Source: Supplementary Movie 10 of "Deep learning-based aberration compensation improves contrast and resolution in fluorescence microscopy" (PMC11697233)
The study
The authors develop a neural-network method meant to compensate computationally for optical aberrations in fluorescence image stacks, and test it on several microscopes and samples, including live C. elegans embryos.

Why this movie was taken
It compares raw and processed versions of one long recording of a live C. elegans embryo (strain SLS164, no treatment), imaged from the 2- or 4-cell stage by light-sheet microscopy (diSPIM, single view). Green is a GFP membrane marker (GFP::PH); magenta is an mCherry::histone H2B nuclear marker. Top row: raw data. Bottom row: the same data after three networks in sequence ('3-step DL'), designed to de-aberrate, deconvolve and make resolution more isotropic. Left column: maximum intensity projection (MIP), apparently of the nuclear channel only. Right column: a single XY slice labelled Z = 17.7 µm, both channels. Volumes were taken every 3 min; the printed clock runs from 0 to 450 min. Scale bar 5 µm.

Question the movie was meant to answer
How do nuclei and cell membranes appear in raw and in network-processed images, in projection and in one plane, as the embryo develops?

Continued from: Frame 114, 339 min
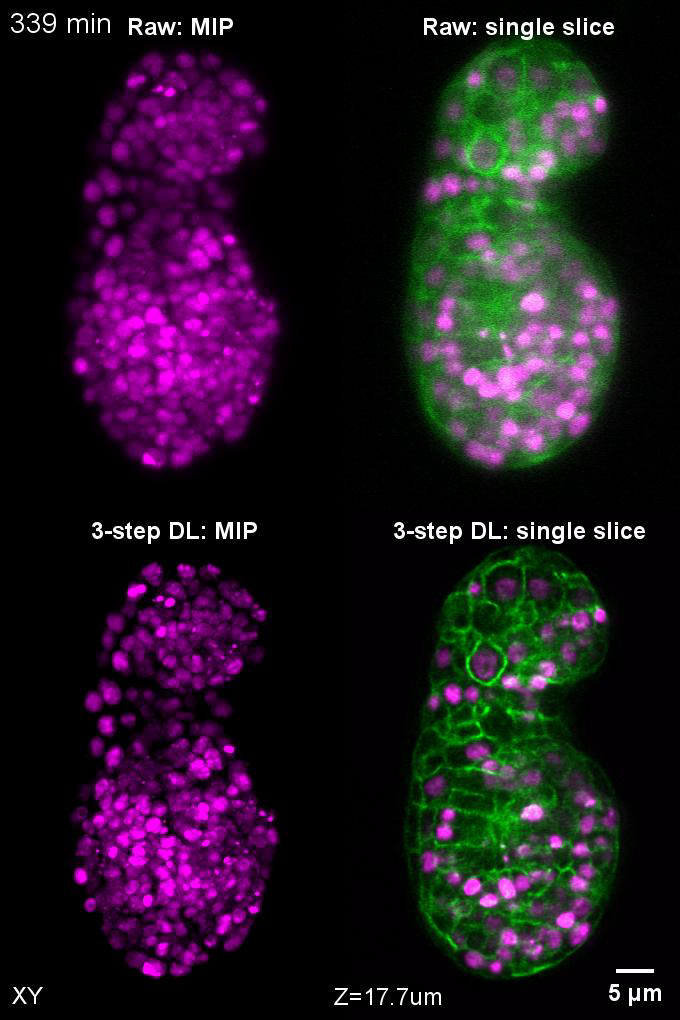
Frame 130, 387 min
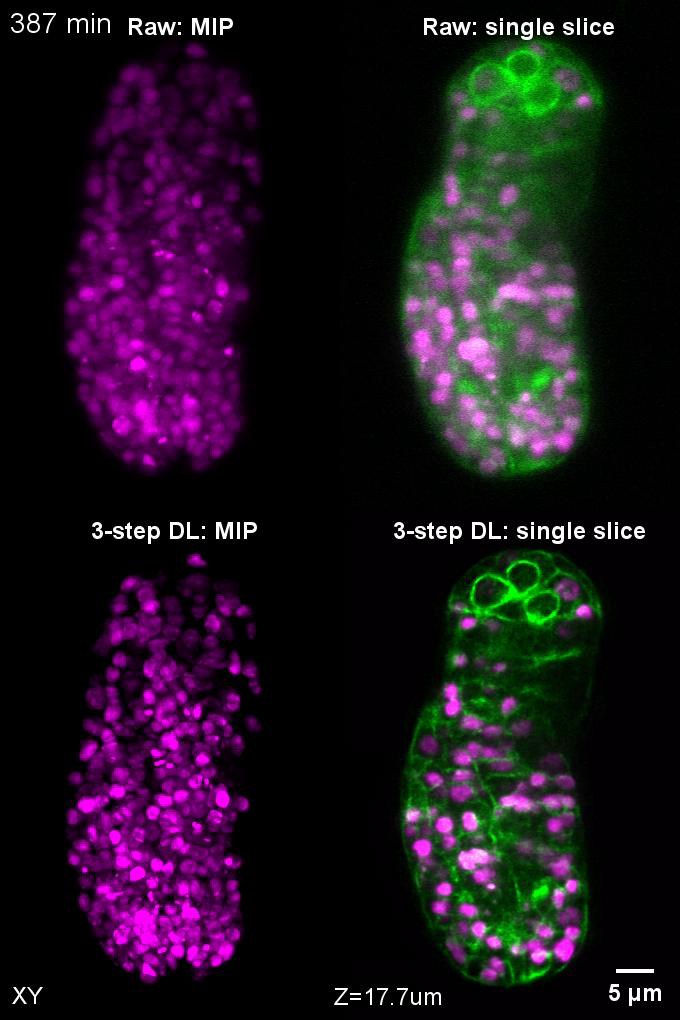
The embryo keeps elongating and folding past comma stage, then begins to shift posture abruptly, probably as its body-wall muscles start to contract. Up to 369 min it changes only gradually: the tail grows a few micrometres further along the ventral side and the cleft shifts toward the head. At 372 min the slice suddenly cuts different tissue behind a wider notch, and at 375 min the embryo is almost back in its earlier posture, too fast and too reversible for growth. Further shifts follow at 381 to 387 min, when the cleft flattens to a shallow indentation and the pharyngeal spokes leave this plane, so the embryo has probably rolled within its eggshell. In other embryos muscle activity begins at about 1.7- to 1.8-fold length and comes with bending and rotation (PMC11189629); muscle is unlabelled here, and each contraction is too brief for 3-minute sampling. Thin slivers of H2B signal at 378 and 387 min fit movement during volume acquisition.

Several strongly GFP::PH-outlined profiles now cluster at the body bend, three by 387 min and at least two without clear H2B, in raw data too. They need not mean division: Z2 and Z3 elsewhere form large anucleate lobes that gut cells later remove, so these are plausibly germ cell bodies and lobes, though oblique sections are possible.

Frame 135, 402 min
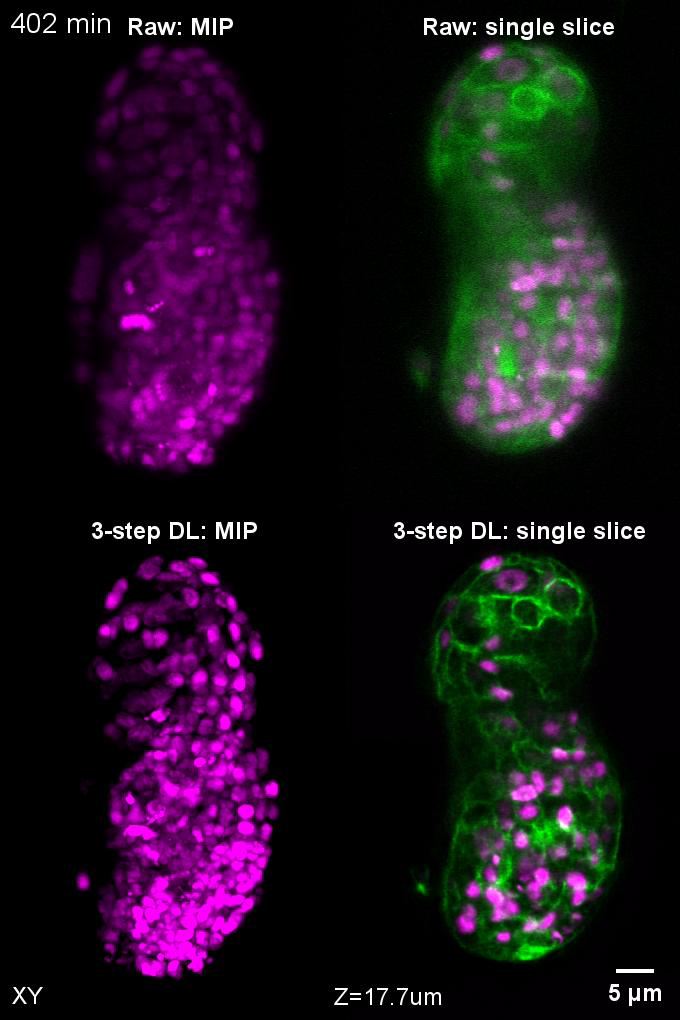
The embryo now moves more strongly, most likely through contraction of its body-wall muscles. Its posture differs in almost every 3-minute volume, far faster than growth or cell division could reshape it. At 390 min nuclei across mid-body smear into transverse streaks, even in raw data, and at 402 min a small H2B-bright body repeats as a row of dots, as if it shifted while the planes were acquired. At 396 min part of the body lies along one flank beside a cleft. By 402 min a waist about 15 µm wide bites in from both flanks, as bending and rolling would produce. In other embryos muscle is needed to elongate past twofold; muscle itself is unlabelled here.

The GFP::PH-rich profiles at the bend change between volumes: at 399 min one holds a nucleus, and at 402 min a clear small ring without evident H2B sits beside a larger, fainter profile. Others have probably left the plane rather than disappeared, and the pairing fits a germ cell body with its lobe. A body outside the embryo, with H2B and GFP::PH signal, sits on opposite flanks at 399 and 402 min if it is the same one, plausibly a dislodged polar body or shed cell. The thick membrane patch at 390 min appears only after processing.

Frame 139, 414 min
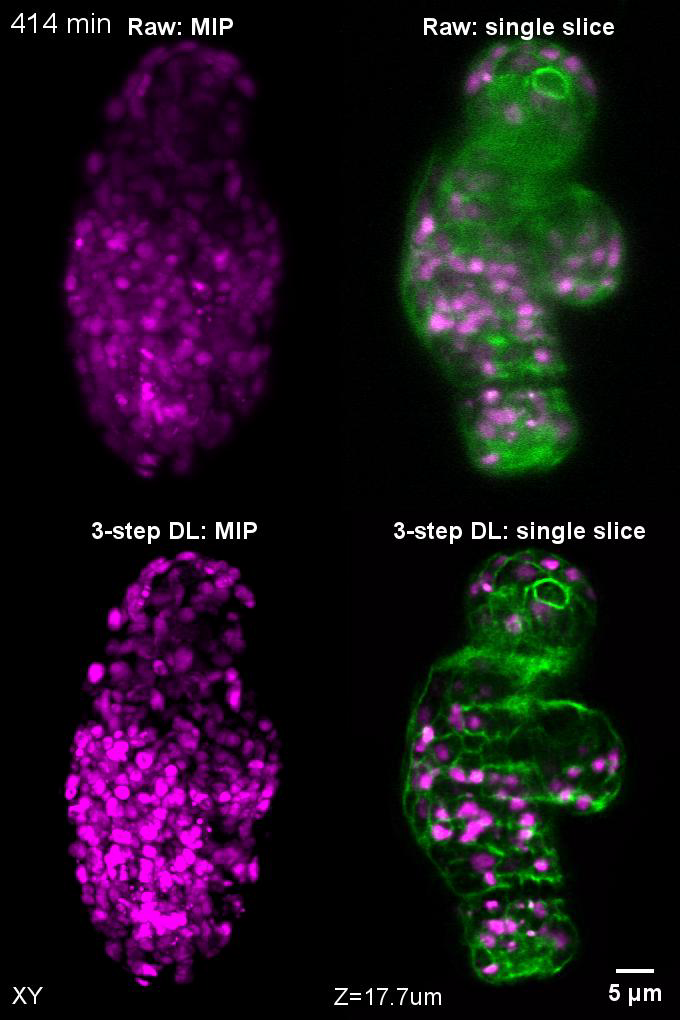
The embryo's muscles appear to be working harder, because its posture is now rebuilt in every volume, too fast for growth or division. At 405 min the slice shows two blocks of tissue meeting at a slight waist; at 408 min this flattens into an almost straight column, and by 411 min the waist is back. At 414 min the body divides into lobes, with a rounded one protruding from one flank, plausibly a folded stretch of body or tail. Overall length stays near 57 µm, so the still-closed eggshell makes any extra length fold.

The sharp transverse steps at 414 min, and nuclei stretched into streaks at 405 and 411 min, probably record movement during acquisition, so the lobes' exact shape is unreliable.

A GFP::PH-rich ring at the bend, clear at 405 min, becomes a dimmer, irregular profile at 408 min, and one is clear again at 414 min, without obvious H2B, even in raw data. This fits a germ-cell lobe moving through the plane. The dark, sharp-edged hole in the processed slice at 411 min has no raw counterpart. The outside body shifts below the dense-nuclei end by 408 min, probably pushed by the rolling embryo.

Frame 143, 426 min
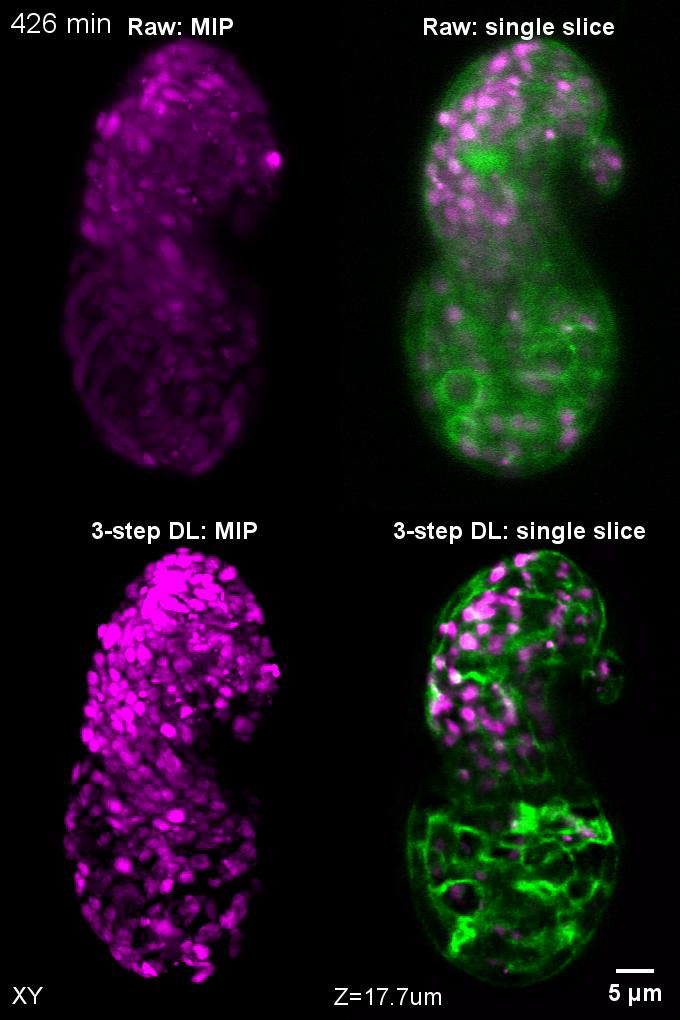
The embryo keeps rolling and refolding under what is probably muscle contraction, and between 423 and 426 min its head appears to turn or slide to the other end of the eggshell. Through 423 min the tightly packed small nuclei, probably neuronal and pharyngeal cells of the head, stay at the same end despite repeated rolling. The slice meanwhile changes from lobes at 414 min to a column with a narrow projection, then to a C shape. By 426 min the packed nuclei lie at the opposite end, and sparser nuclei replace them.

GFP::PH-outlined profiles, plausibly germ cells or their lobes, also change ends, so movement of the whole body explains this better than cell migration or division. The route went unsampled, but arcs of smeared H2B signal in the raw projections at 420 and 426 min fit rotation during acquisition.

A lobe about 4 by 6 µm in the new cleft holds two or three separate H2B-bright spots, even in raw data, which fits the tail tip in section better than the loose body seen earlier. The heavy membranes beyond the waist appear mainly after processing, so they are not evidence of membrane growth.

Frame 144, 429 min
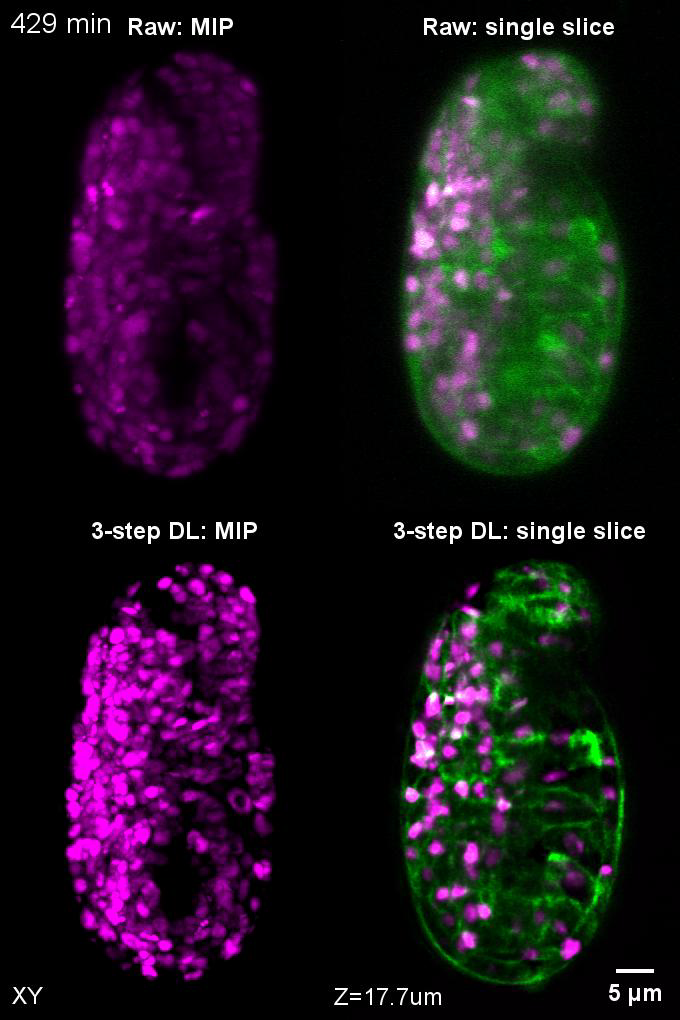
The embryo refolds again within 3 minutes, probably by muscle contraction and rolling, from a waisted C to a compact oval that still spans about 56 µm. The mid-body waist disappears, and a cleft now lies near one end beneath a curled lobe, plausibly a bent stretch of tail or body.

The small, packed nuclei that filled one end at 426 min now form a band along most of one flank, so H2B signal is nearly even between the two ends. This could be the head and ventral nerve-cord precursors seen side-on, either because the body slid part-way along the shell or because a roll or twist brought that side into view.

Beside the band, nuclei are sparser and GFP::PH marks several transverse membranes, faintly visible in raw data. These may be borders between large gut or epidermal cells. A nucleus-poor patch in the projection still contains GFP::PH signal in the slice, so it is more likely cytoplasm-rich tissue, perhaps gut, than empty space. Two GFP::PH-rich spots remain candidate germ-cell lobes.

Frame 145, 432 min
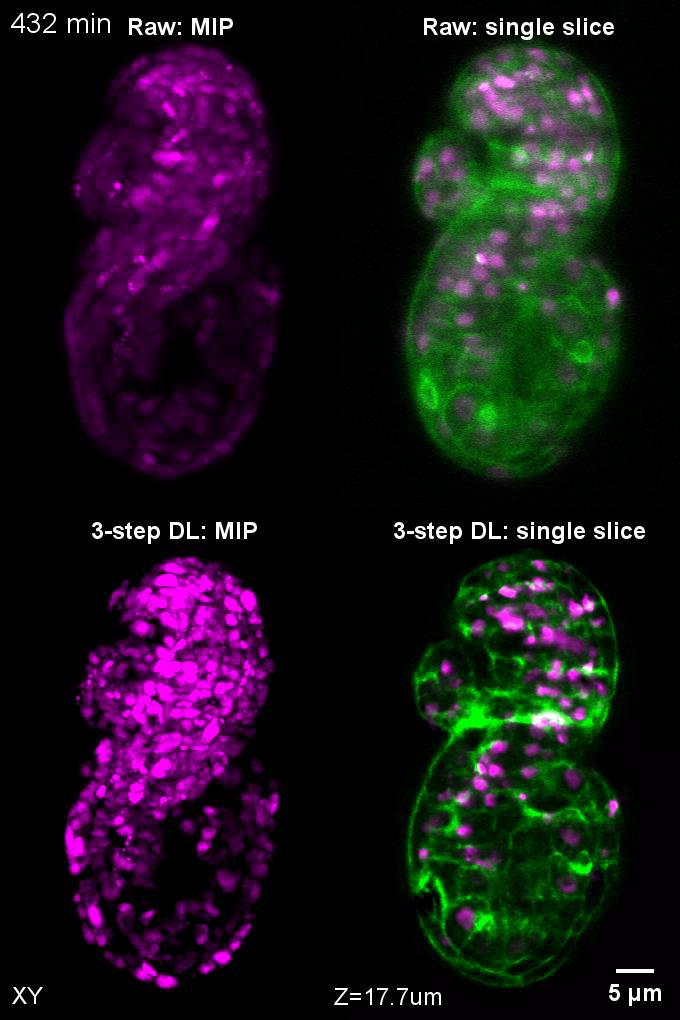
The embryo refolds from the compact oval into a deeply waisted shape within 3 minutes, again too fast for growth and probably by muscle contraction and rolling. Its length stays near 57 µm, as expected inside an intact eggshell. The small, packed nuclei now fill one end and continue as an oblique band to one flank of the other half, which fits a head and ventral cord seen on a twisted body. Their return to the end they occupied at 426 min favours a real change in body orientation, though the route remains unsampled.

A lobe about 8 by 12 µm sits beside the waist. Several nuclei in it, even in raw data, make it multicellular tissue, plausibly the tail, rather than a loose polar body.

The sparse half keeps its nucleus-poor core and larger, dimmer nuclei, consistent with gut. Three GFP::PH-rich profiles there remain candidate germ-cell bodies or lobes; processing breaks the flank ring that is closed in raw data.

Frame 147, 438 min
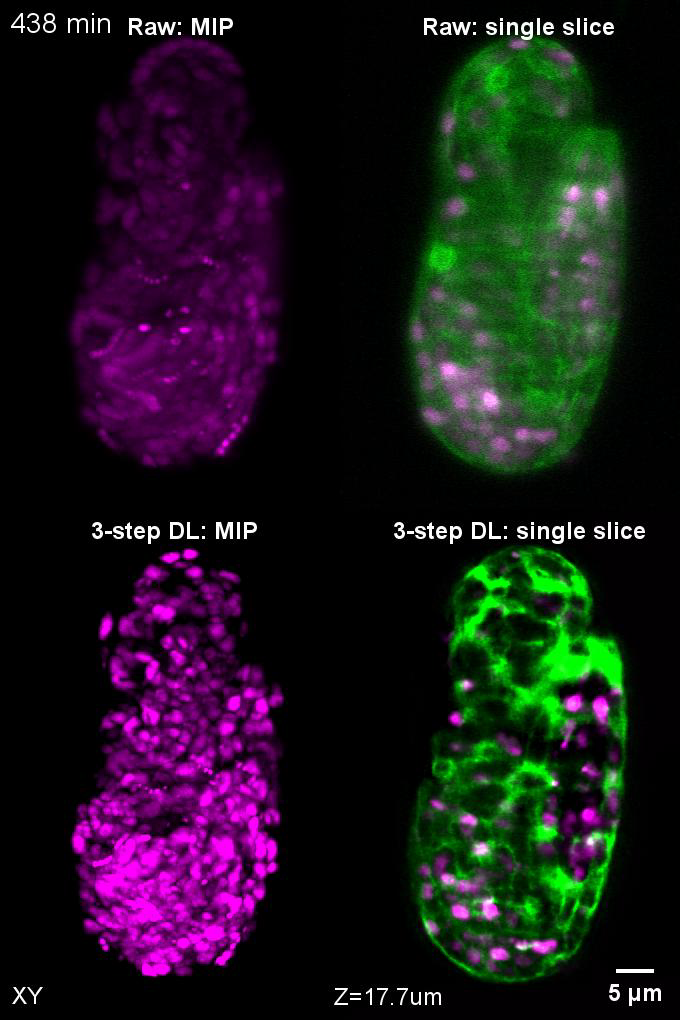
The embryo reverses its fold again, most likely by muscle-driven sliding or turning inside an eggshell that still holds it to about 57 µm. At 435 min the head-like mass of packed nuclei remains at its 432-min end and extends down one flank, with the multicellular lobe still at the waist. By 438 min packed nuclei fill the opposite end and sparse ones replace them. The waist is nearly gone, and a new cleft separates a blunt lobe on the other flank, perhaps the same tail refolded.

The projection spans the imaged depth, so a simple roll explains this poorly, strengthening the case for real reversals. Swirled streaks and beaded arcs of H2B signal, even in raw data, fit rotation during acquisition.

Several stacked GFP::PH-outlined profiles appear in the sparse half at 435 min. By 438 min one compact, GFP::PH-rich body stands out at the flank, still a candidate germ-cell lobe; motion could have duplicated the earlier profiles. The heavy membranes at the sparse end are largely absent from raw data, so they are probably processing artefacts.

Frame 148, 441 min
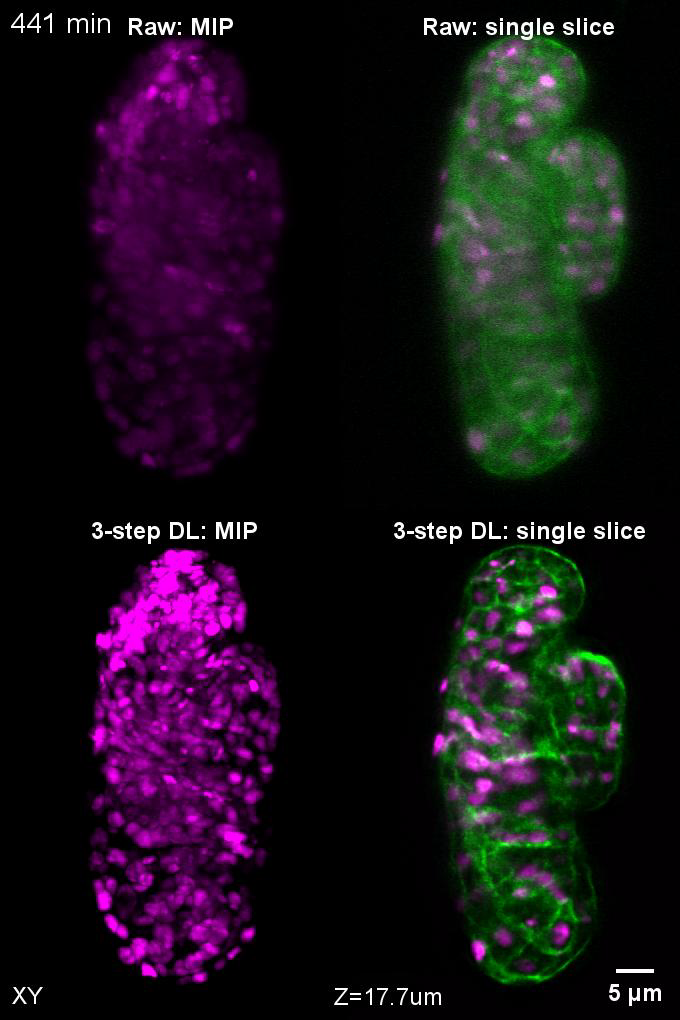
The embryo has refolded again within 3 minutes, probably by muscle-driven turning or sliding, while the eggshell still holds it to about 57 µm. The smooth-sided lobe seen at 438 min is now cleft from the main body at both ends in the slice, measuring roughly 10 by 21 µm. A closed GFP::PH outline around many small nuclei, visible in raw data too, fits a limb of the folded body, plausibly the tail, cut by this plane.

Tightly packed, H2B-bright nuclei return to the end they occupied at 435 min, but as a smaller cap, so the head has probably changed ends again. Nuclei nearest the objective dominate a projection, so a roll of the doubled-over body could contribute. In other embryos contractions at this stage come on average about 40 s apart (PMC11189629), so several probably pass between volumes.

The opposite end now shows larger cells with clear membranes in raw data, perhaps gut or epidermis. The GFP::PH-rich candidate germ-cell bodies have left the plane, and the heavy membranes are gone, supporting an artefact. Transversely stretched mid-body nuclei fit continued movement.

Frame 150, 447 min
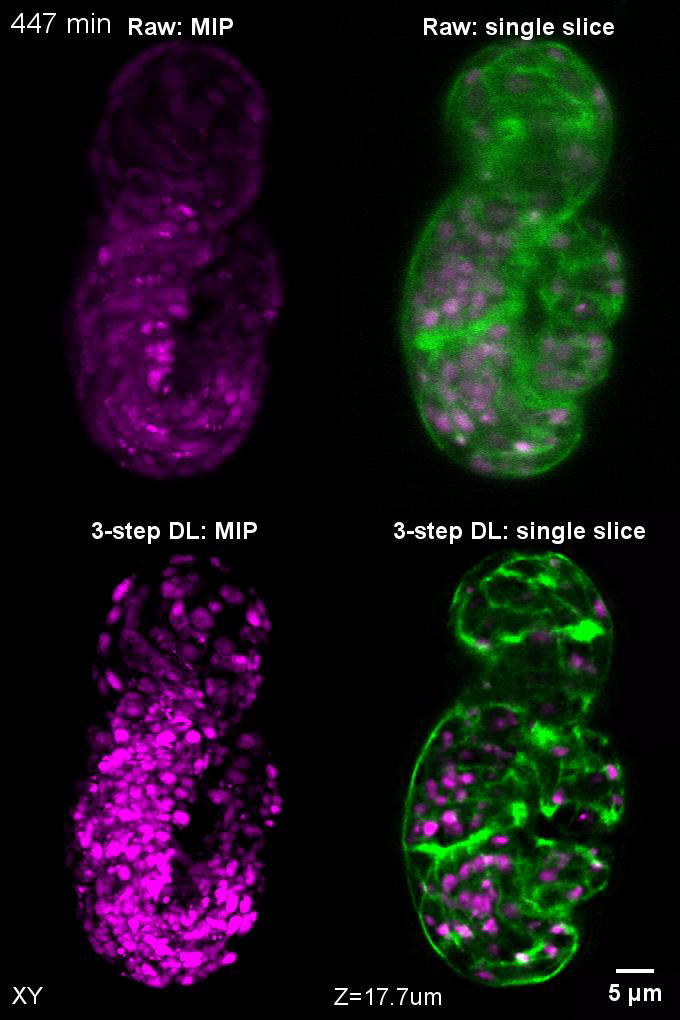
The embryo refolds twice in 6 minutes, again most likely through muscle contraction inside a shell that holds it to about 52 to 57 µm. At 444 min packed nuclei fill a rounded lobe at one end, set off in the slice by a slight neck, and run down one flank. By 447 min the packed nuclei, probably head and nerve-cord cells, have moved to the opposite end and curve around a nucleus-free gap. The end they left is now a pinched-off lobe of larger, sparser nuclei, perhaps gut and epidermis of the mid-body or tail. The head has therefore probably turned or slid along the shell once more. Part of the gap is dark for GFP::PH even in the raw slice, so it is probably a cleft between body limbs, unlike the cytoplasm-filled patch at 429 min.

A strong GFP::PH band, visible in raw data, runs inward from the flank between two groups of packed nuclei. It could be an apical midline, such as the pharynx, or two folded surfaces pressed together. Curved H2B streaks fit continued movement; no divisions are identifiable.

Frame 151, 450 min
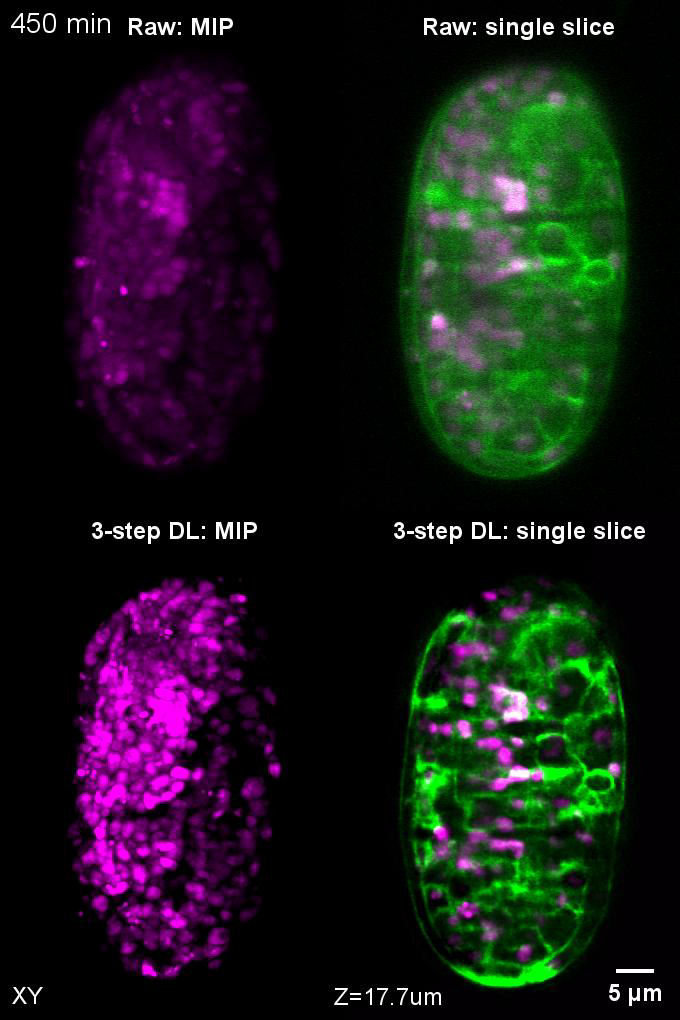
The embryo refolds once more, from the looped posture into a smooth, compact oval about 53 µm long, within 3 minutes and again most likely by muscle contraction. The pinched-off lobe and the nucleus-free gap both vanish, which supports reading the gap as a transient cleft between body limbs. Packed nuclei, probably head and nerve cord, now run along one flank, with sparser, dimmer ones along the other. No divisions are identifiable, so the change is one of posture.

Two closed GFP::PH rings, about 3 to 5 µm across and sharp in raw data too, reappear on the sparse side. The larger holds faint H2B signal at most and the smaller none evident, so they could be a germ-cell body and its anucleate lobe, though identity remains unproven.

Ladder-like transverse membranes and a square-edged, H2B-bright block, present in raw data, probably record movement during acquisition rather than new cell borders or condensed chromatin. The recording ends with the embryo still folded inside its shell.

